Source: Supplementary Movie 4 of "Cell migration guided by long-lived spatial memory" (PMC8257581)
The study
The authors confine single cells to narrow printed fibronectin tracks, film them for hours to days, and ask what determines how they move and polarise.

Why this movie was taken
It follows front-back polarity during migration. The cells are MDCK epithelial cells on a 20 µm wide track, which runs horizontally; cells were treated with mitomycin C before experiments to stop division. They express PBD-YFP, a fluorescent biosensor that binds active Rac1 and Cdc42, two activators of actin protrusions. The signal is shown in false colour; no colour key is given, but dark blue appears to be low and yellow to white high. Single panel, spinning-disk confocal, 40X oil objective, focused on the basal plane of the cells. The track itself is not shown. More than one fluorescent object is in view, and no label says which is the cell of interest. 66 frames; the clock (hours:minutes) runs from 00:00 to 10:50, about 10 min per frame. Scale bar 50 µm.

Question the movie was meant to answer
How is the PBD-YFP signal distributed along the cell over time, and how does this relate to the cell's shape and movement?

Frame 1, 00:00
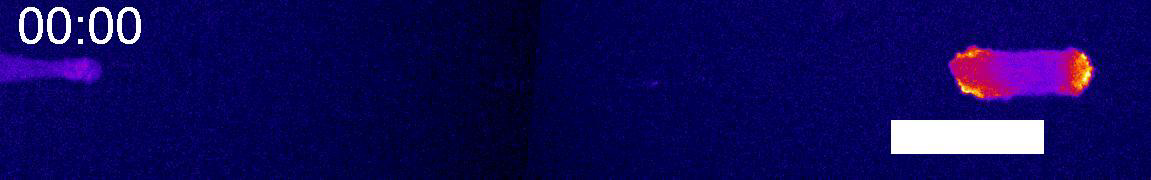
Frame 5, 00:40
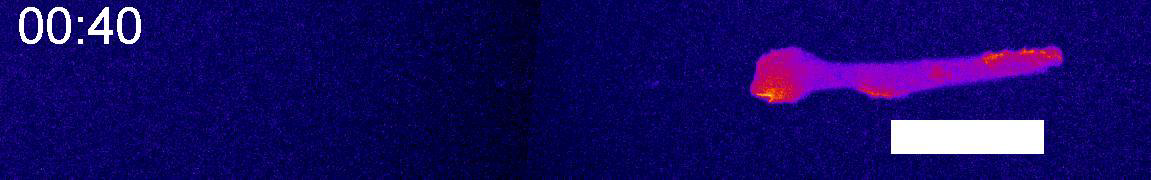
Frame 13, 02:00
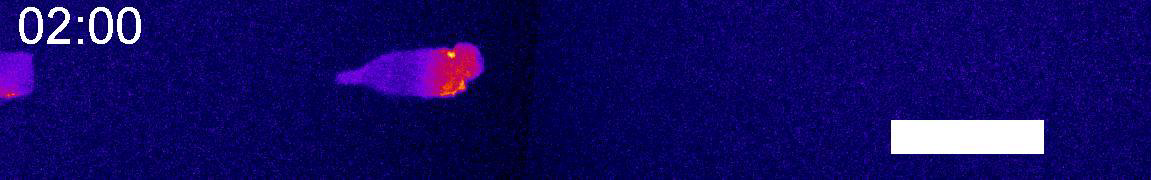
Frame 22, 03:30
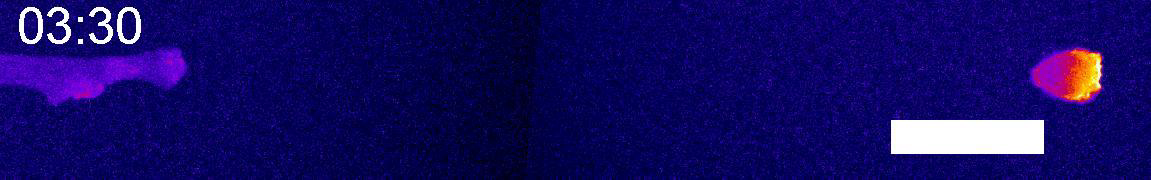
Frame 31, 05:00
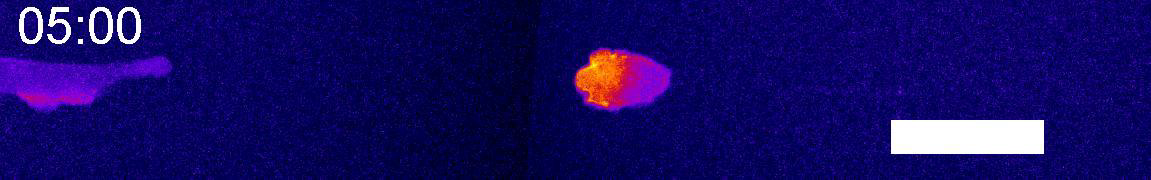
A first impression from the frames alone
The cell turns at the same two places until it crosses one of them onto track another cell has just occupied. Frames: the turns near 01:50 and 05:40 occur within about 7 µm of each other, and those near 03:40 and 07:50 within about 3 to 4 µm. The right-hand end of the cell at 00:00 to 00:30 also sat within roughly 10 µm of the latter place, and the furthest reach there creeps outward a few µm per visit. No barrier is visible. From 06:40 to 09:30 the dim neighbour covered the track on both sides of the left turning place. At 09:30 to 09:40 the bright cell crossed that place at 2.3 to 2.9 µm/min without pausing. Inference: cells may alter the track (deposited matrix, remodelled fibronectin or membrane residue), turn at the edge of altered track, and accept track altered by another cell. This would be an external spatial memory. Unseen neighbours and timing remain alternatives.

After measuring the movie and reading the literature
Cell turns at edges of its own trail
One crawling epithelial cell turned back two times at each end of its track within about 10 micrometres of its earlier limits, then once ran past one limit after another cell had covered the track beyond it; the source paper already explains such turns by long-lived trails that cells leave behind.

Two limits come first. Nothing in these movies labels or removes a trail, so the cause of the turns is untested here. The crossing is a single event and has no second case to compare with.

The bright MDCK cell shuttles along its track and turns near its earlier limits: 103.3 then 96.4 µm at the left, 361.1, 371.2 and 371.6 µm at the right. No cell was visible within about 74-96 µm at the left turns. The right turn lies 4-5 µm from the image border, so an unseen neighbour there remains possible. Drift, seam and repeated frames show no sign of being the cause.

A dim neighbour then spread over the left limit and withdrew. The bright cell followed and passed its old limit at 28.8 and 25.8 µm per frame, where it had slowed to 12.1 and 7.5 µm and reversed on its two earlier visits. The first reader's observation is confirmed, but it omits that the cells touched or nearly touched at 09:20.

In Movie 3, 12 of 12 early turns fall within 5 µm of the earlier limit. Later only 8 of 15 do: 6 lie well inside, and one goes 33.3 µm beyond with no other cell in view. Turning at the edge is therefore a tendency, and cells can cross an edge alone. Turning positions were tighter than shuffled run lengths give in Movie 3's early phase (p = 0.03) and in the Movie 5 control cell (28 turns, p = 0.001), which speaks against independent timed runs.

The source paper reports this as its main result: cells leave lasting footprints, tend to reverse at their edge, and run persistently on tracks conditioned by other cells, since removed. Figure 1i is a kymograph of this very cell, and Supplementary Fig. 1e plots its edges through the crossing. The review file says a cell's path depends on the history of all cell trajectories.

What is left is one unremarked encounter with a live neighbour. The neighbour's front was slower across track neither cell had been seen to visit (about 9 µm per frame) than on its own track (17-23) or on entering the bright cell's range (about 30). But it then slowed and stopped inside that range, and two dim cells were colliding and separating. Trail, contact-following and chance overshoot all remain open for the crossing, at about 45, 25 and 25%. Cells following trails of other live cells are known elsewhere. The finding is real and ordinary: it belongs to the source paper.

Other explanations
1. Following or contact with the retreating neighbour. For: about 12 µm behind it, touching or nearly so at frame 57, just before the crossing. Against: it keeps going when the gap is about 45 µm at frame 59. About 25% for the crossing.
2. Chance overshoot. For: the Movie 3 cell went 33.3 µm past its limit with no neighbour in view, and some control trajectories escape. Against: here it went at least 93.5 µm, without slowing at the limit. About 25% for the crossing.
3. Internal clock with independent run lengths. Against: shuffle test in Movie 3 (p = 0.03) and Movie 5 control (p = 0.001), and the paper's amplitude-period argument. Not testable in this movie (4 turns). About 5% for the turns.
4. Unseen neighbour or flaw at the right end. Cannot be excluded; the border is 4-5 µm from the turn. At the left the nearest visible cell was about 74-96 µm away, so visible contact is excluded.
5. Drift, seam or repeated frames: no sign.

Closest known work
PMC8257581 (source, opened): same phenomenon, same explanation, and other cells' footprints shown to be accepted. Left over: only one unremarked event in which the other cell was alive and still on the track.
PMC7190671 (opened): HT1080 cells migrate along deposited exosome trails; no turning at trail edges.
PMC9091308 (opened): breast cancer follower cells use live leaders' hyaluronan- and vesicle-coated trails; different cells, no 1D reversal.
PMC3773336 (abstract in search only, not opened): collisions on micropatterns, relevant to the contact rival.

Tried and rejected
Image seam, repeated frames and drift: no sign as causes. Visible contact at the left turns: rejected. Strict "always turn at the visited edge": rejected, since 6 of 27 Movie 3 turns are well inside and 1 of 27 far beyond, and the neighbour turned inside visited track. My first Movie 3 overshoot measure let the same excursion count as earlier track and hid the 33.3 µm overshoot; a check replaces it. The Movie 5 conditioned-strip tracker failed near the label, so only its kymograph is used.

